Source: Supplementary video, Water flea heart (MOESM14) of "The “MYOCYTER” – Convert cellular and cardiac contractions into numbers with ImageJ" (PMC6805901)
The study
The authors present a free ImageJ macro that measures contractions of cells or whole hearts from ordinary videos. It compares each frame with the next one ("speed") and with a reference frame ("amplitude"). They try it on synthetic videos, isolated mouse heart muscle cells, an exposed mouse heart and water flea hearts.

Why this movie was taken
It is an example video of a whole heart inside a living animal, the water flea Daphnia pulex, a model in which the authors also tested ethanol. Animals lay in nutrient solution under a coverslip. The view is a single greyscale panel in transmitted light, with no fluorescent marker, at 10-fold magnification, recorded by a smartphone on the eyepiece. The methods give 120 frames per second and about 10 s per animal; this file has 400 frames, about 3.3 s if that rate holds. There is no printed clock or scale bar. Whether this animal received ethanol is not stated.

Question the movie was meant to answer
How does the heart wall move over time, and can its contraction and relaxation be followed from frame to frame?

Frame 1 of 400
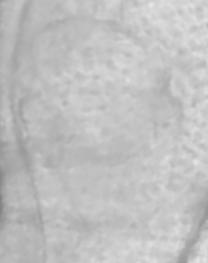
The heart of a living *Daphnia pulex* lies just beneath the dorsal carapace, a single muscular sac suspended in a blood-filled pericardial sinus. Here its rounded, faint outline sits beside the long curved line that is probably the carapace, with granular tissue, perhaps fat cells or gut, on the opposite side. From other work, the thin wall consists of striated muscle cells. When they contract together, calcium-triggered actin–myosin shortening squeezes haemolymph out through an anterior opening into an open circulation without closed vessels. On relaxation, the wall and its elastic attachments re-expand the chamber, and haemolymph re-enters through the ostia (PMC7552287 for the open circulation and ostia), usually described as two lateral slits. Daphnia hearts typically beat several times per second, so about 3 s should span many cycles if the stated frame rate holds.

The recording asks whether the wall's inward and outward movement can be followed frame by frame, giving contraction and relaxation speed, amplitude and rhythm, the properties a drug such as ethanol might alter.

Right now the heart is probably contracted. Its arched end and its carapace-facing side stand clear of the carapace by a narrow gap, and the shoulder beside the granular tissue is drawn in to a dark notch with a pale recess next to it, as expected when the muscle has pulled the wall inward. One frame alone cannot prove the phase, and the wall's low contrast leaves much of its border uncertain.

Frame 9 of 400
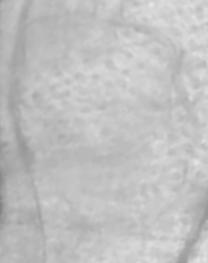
The heart is relaxing and refilling. It starts fully contracted and barely moves for about three frames. By about frames 4-6 its carapace-facing side has closed the narrow gap to the carapace, and between frames 6 and 9 the opposite side swings out quickly toward the granular tissue, turning the rounded arch into a broader, squarer shoulder. The carapace line stays put, so this is the heart's own movement rather than a shift of the animal. By frame 9 the wall has covered only about half of its outward stroke and is still moving.

At 120 frames per second, the interval lasts about 67 ms, most of the movement falling in its last 25-30 ms. Underneath, the muscle cells are probably clearing calcium and releasing their cross-bridges, letting elastic recoil and the attachments pull the wall out. That should draw haemolymph in through the ostia, though neither opening nor flow can be made out. The side-to-side delay may reflect uneven relaxation or attachment, the carapace stopping one side early, or the wall's tilt in the focal plane.

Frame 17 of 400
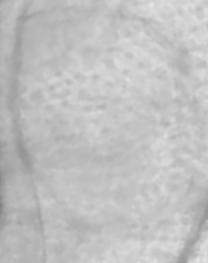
The heart goes on filling, fast at first and then ever more slowly, and is nearly but not quite full at frame 17. About half of the outward stroke remained at frame 9; roughly half of that is covered by frame 12, when the wall at the arched end has shifted outward and meets the carapace more distinctly, and the shoulder beside the granular tissue has spread and turned from a crisp line into a diffuse patch. From frames 12 to 17 the arched end's border on the granular side and the rest of the wall keep creeping outward, so this is a slow late filling rather than a rest. The blurring at the shoulder probably means that the bulging wall has tilted or left the focal plane, so its final extent there is uncertain.

The steady slowing fits a relaxed muscle sac whose elastic recoil is running down while haemolymph still trickles in, or muscle that is still losing its last tension; the frames cannot separate these. The next contraction has not visibly begun. Daphnia's beat is described as myogenic (PMC12173499), so the muscle's own pacemaker probably sets how long this phase lasts.

The dark granules over the chamber hold their positions as the wall moves, so they probably belong to overlying tissue rather than to circulating blood cells.

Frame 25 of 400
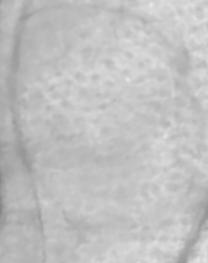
The heart tops up its last few per cent, holds almost still from about frame 19 to 24, then probably begins its next contraction between frames 24 and 25. Until then the granules and most of the wall barely move, and the blurred shoulder beside the granular tissue only becomes a little more compact. At frame 25 the arched end sharpens into a smooth, continuous curve, and a fine curved edge and faint streaks appear just inside the shoulder. These changes exceed the preceding flicker, but with one frame a change of wall tilt or focus remains possible.

If this is the onset, the truly quiet part of filling lasted only about 50 ms at 120 frames per second, after a longer slow approach to full size. The muscle has probably just been excited, with calcium rising and cross-bridges starting to tense the wall before the chamber has narrowed much. Ejection cannot yet be seen.

Several granules keep their places while others fade at frame 25, so part of that texture may belong to the wall rather than to overlying tissue.

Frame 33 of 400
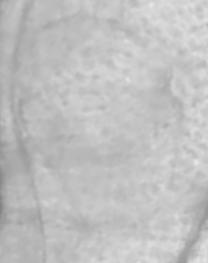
The heart contracts, confirming that frame 25 caught the onset of a beat. The shoulder beside the granular tissue leads: from frames 25 to 28 its diffuse patch draws inward and becomes a crisp, notched edge, then slows. The arched end keeps retreating through about frame 32, pulling away from the carapace at its corner. The carapace-facing wall separates last, reopening a narrow gap by frames 30-33, while the carapace itself stays put.

Actin-myosin shortening is probably spreading tension around the sac, squeezing haemolymph forward while the ostia are shut, though neither valves nor flow can be resolved. The staggered motion could reflect conduction, but uneven attachment or wall tilt is equally possible. A pale recess opens between the indented wall and its surroundings. Its outer border stays still while the wall withdraws, so the wall is probably uncovering tissue or fluid that was behind or beside it rather than pulling tissue inward.

The inward movement starts abruptly, its fastest step falling within the first frames; most of it takes about 55 ms at 120 frames per second, and it is nearly complete by frame 33. One bright speck stays fixed throughout, so at least that feature probably lies outside the moving wall.

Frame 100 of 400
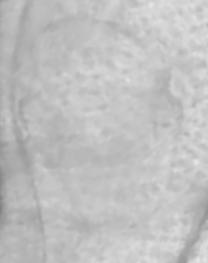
The heart keeps beating steadily and returns to nearly the same contracted shape, slightly further through systole than at frame 33: the notch in its shoulder is deeper and the gap beside the carapace wider. About two beats separate these frames. The latest runs from one contracted state near frame 68 to the next near 100, about 270 ms or 3.7 beats per second if 120 frames per second holds.

The wall repeats its earlier sequence. It springs out through about frame 76, fills on slowly until about 88-90, then contracts shoulder first, arched end next and carapace-facing side last. This repeatability makes chance distortion unlikely, but still cannot separate conduction from uneven attachment. A regular pacemaker probably triggers each calcium rise, with calcium removal allowing the similar refilling.

The pale recess beside the notch re-forms at the same place with its outer border unmoved, so the withdrawing wall probably exposes the same neighbouring tissue or haemolymph space each time. No lasting change in rhythm or shape is evident.

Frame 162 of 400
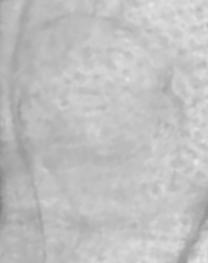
The heart is contracting again, with no lasting change in rhythm or shape. Just under two beats have passed: frame 162 closely matches frame 130, giving about 270 ms per beat at 120 frames per second, still near 3.7 beats per second. Its shallower shoulder notch and narrower carapace gap than at frame 100 mean that it is slightly earlier in systole, not beating more weakly.

The beat adds a clue about the staggered wall motion. During relaxation, the carapace-facing wall closes its gap by frame 138 while the shoulder is still notched; the shoulder swings out by 142, at about the same time as the arched end. During contraction the shoulder is drawn in by 158, before that gap reopens. Compared with the carapace-facing wall, the shoulder therefore moves in earlier and out later, which a simple conduction delay with equal contraction times would not produce. Probably the filled chamber presses against the carapace, so that this side becomes visible as a separate wall only after substantial emptying and meets the carapace again before the rest has refilled. Longer local activation or wall tilt could contribute.

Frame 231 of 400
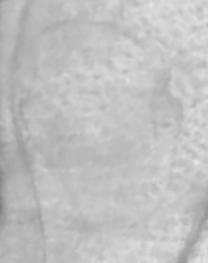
The heart is near the end of another contraction, with steady rhythm and stroke. Two beats after frame 162, frame 227 shows almost the same shape, giving about 270 ms per beat at 120 frames per second. By frame 231 the arched end has drawn further from the carapace and the side gap has widened. This is later systole and closely matches frame 199, so it does not mean a stronger beat.

The two strokes differ in speed, and contraction is the faster. The chamber needs about 85 ms for most of its re-expansion, roughly frames 201 to 211, then creeps to full size by about 216-221. It contracts over about 55 ms, frames 221 to 228, with its largest step right at the start. So abrupt an onset suggests that the muscle cells are excited almost together. Refilling is quickest around frames 203-205 and then fades, as expected if elastic recoil of the wall and attachments drives it and weakens as the chamber widens, although slow calcium removal or narrow ostia could also set the pace.

The pale recess returns with the same lobed border; its outer edge does not follow the wall, so it is more likely exposed than pulled.

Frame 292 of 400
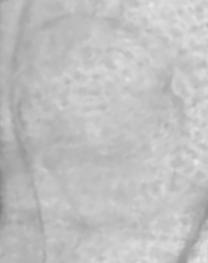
The heart is partway through another contraction, and its rhythm and stroke are unchanged. Just under two beats separate the frames: frame 264 nearly repeats frame 231, and frame 292 repeats frame 260, giving about 270 ms per beat at 120 frames per second. The narrower carapace gap at 292 therefore marks an earlier moment in systole rather than a weaker beat, which suggests that pacemaking and calcium cycling stay regular.

The pale recess beside the shoulder adds a mechanical clue. It narrows as the wall moves outward at frame 268, disappears from view by 272, then reappears as a thin sliver at 288 and widens by 292. Only its heart-facing side shifts; its outer border keeps its place whenever it is visible. The filling heart therefore probably slides over it or presses it flat from one side, rather than pushing a lobe of tissue away and letting it spring back. What the recess contains cannot be told.

Several dark granules over the chamber are clear at fixed positions from frames 268 to 288 but fade somewhat as contraction gets under way, around 290. The filled heart probably lifts overlying tissue into focus, which could explain the fading at frame 25 without placing those granules in the wall.

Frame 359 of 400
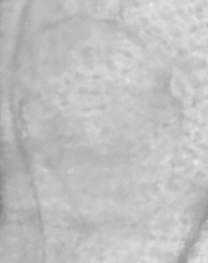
The heart is well into another contraction, with rhythm and stroke unchanged. Two beats after frame 292 would fall near 356 at about 270 ms each, so the wider carapace gap at 359 marks slightly later systole rather than a stronger beat. Frame 327 shows nearly the same state one beat earlier. Such close repetition suggests that pacemaker timing and calcium cycling stay steady.

This beat adds a clue about the direction of shortening. As the wall contracts between frames 351 and 359, the dark patch at the shoulder moves inward and also away from the arched end, while the arched end retreats in the same general direction. The reverse occurs during refilling between 331 and 335. If the patch marks one piece of wall, the muscle cells probably shorten the chamber lengthwise as well as narrowing it, which would help expel haemolymph. Alternatively, different parts of a tilting wall may come into view edge-on; muscle fibres cannot be resolved here.

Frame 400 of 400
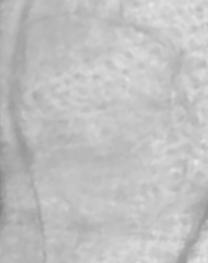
The heart completes one more full cycle and is caught refilling as the recording ends. Contraction peaks just after frame 359; the chamber then re-expands mostly between frames 364 and 374, is full near 379, contracts through 386 to 393, and is swelling again at 400. The carapace-facing gap has already closed, while the shoulder is still moving out and its pale recess has shrunk to a thin remnant. This repeats the earlier order, in which the carapace-facing side reaches its limit first and the shoulder and arched end follow.

The dark shoulder patch again moves outward and toward the arched end on refilling, and back on contraction. That supports lengthwise as well as sideways shortening, though wall tilt remains possible.

Comparing this refilling with the one at frames 6-9 gives twelve beats of 32-34 frames each, about 272 ms at 120 frames per second, and the stroke keeps the same size to within a few per cent. Steady pacemaking and calcium cycling are the likely basis. So contraction and relaxation can be followed here, but ejected volume, valve action and any ethanol effect cannot be judged.

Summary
The heart of this *Daphnia* works as a single muscular sac that contracts abruptly, springs open more slowly and then creeps to full size, in a steady cycle. Frame 1 catches it contracted. It is about half re-expanded at frame 9, nearly full by frame 17, almost still from about 19 to 24, starts contracting near frame 25, and is nearly fully contracted at frame 33. Twelve contraction onsets follow one another every 32-33 frames, about 272 ms or 3.7 beats per second at 120 frames per second, and the stroke varies by only a few per cent, with no visible drift.

From other work, the beat is myogenic (PMC12173499): calcium-triggered actin-myosin shortening expels haemolymph, then relaxation lets elastic recoil refill the chamber through the ostia. Steady pacemaking and calcium cycling probably explain the regularity seen here, although neither was measured. The arched end and both sides move inward together with a stagger of a few frames, while the carapace stays put, so the motion belongs to the heart.

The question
The movie answers the question well for movement and timing. Contraction and relaxation can be followed clearly at the shoulder beside the granular tissue, the arched end and the carapace-facing side. The rest of the wall is faint in single frames, but its movement from frame to frame marks out nearly the whole border, an oval that narrows away from the arched end. At its widest the chamber narrows by about a sixth in each beat. Frames 25-33 show contraction, frames 1-12 and 201-211 refilling, and frames 12-24 the slow last filling. Frame 25 against frames 100 and 292 shows the stroke, and the kymograph shows its repetition.

Wall tilt may mimic some movement. Rhythm, relative timing and relative narrowing are therefore well supported if the frame rate holds, but absolute amplitude, ejected volume, valve action and any ethanol effect are not.

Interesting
1. The shoulder moves inward first, and it moves outward after the carapace-facing wall (frames 138-162, again at 400), together with the arched end. The shoulder may stay active longer, or the carapace may hold the opposite wall until the chamber has partly emptied and stop it early on refilling. The order is fairly certain, the cause is not. Calcium imaging across the wall, with and without coverslip pressure, would separate these.

2. Contraction is the faster stroke: most of it takes about 55 ms, against about 80 ms for refilling, in every complete beat. Near-simultaneous excitation of the muscle probably makes the onset abrupt, while refilling fades as elastic recoil runs down or as haemolymph enters through narrow ostia. I am confident of the difference, less of the cause. Cutting single attachments by laser should slow the early refilling if they supply the recoil.

3. A pale, lobed recess opens beside the contracted shoulder and disappears when the heart fills (frames 268-292). Its outer border never moves, so the wall more likely covers and uncovers it, or flattens it from one side, than pulls tissue along. Its return is certain, its identity unknown. Tracer injected into the haemolymph and faster optical sectioning would test whether it is a fluid space.

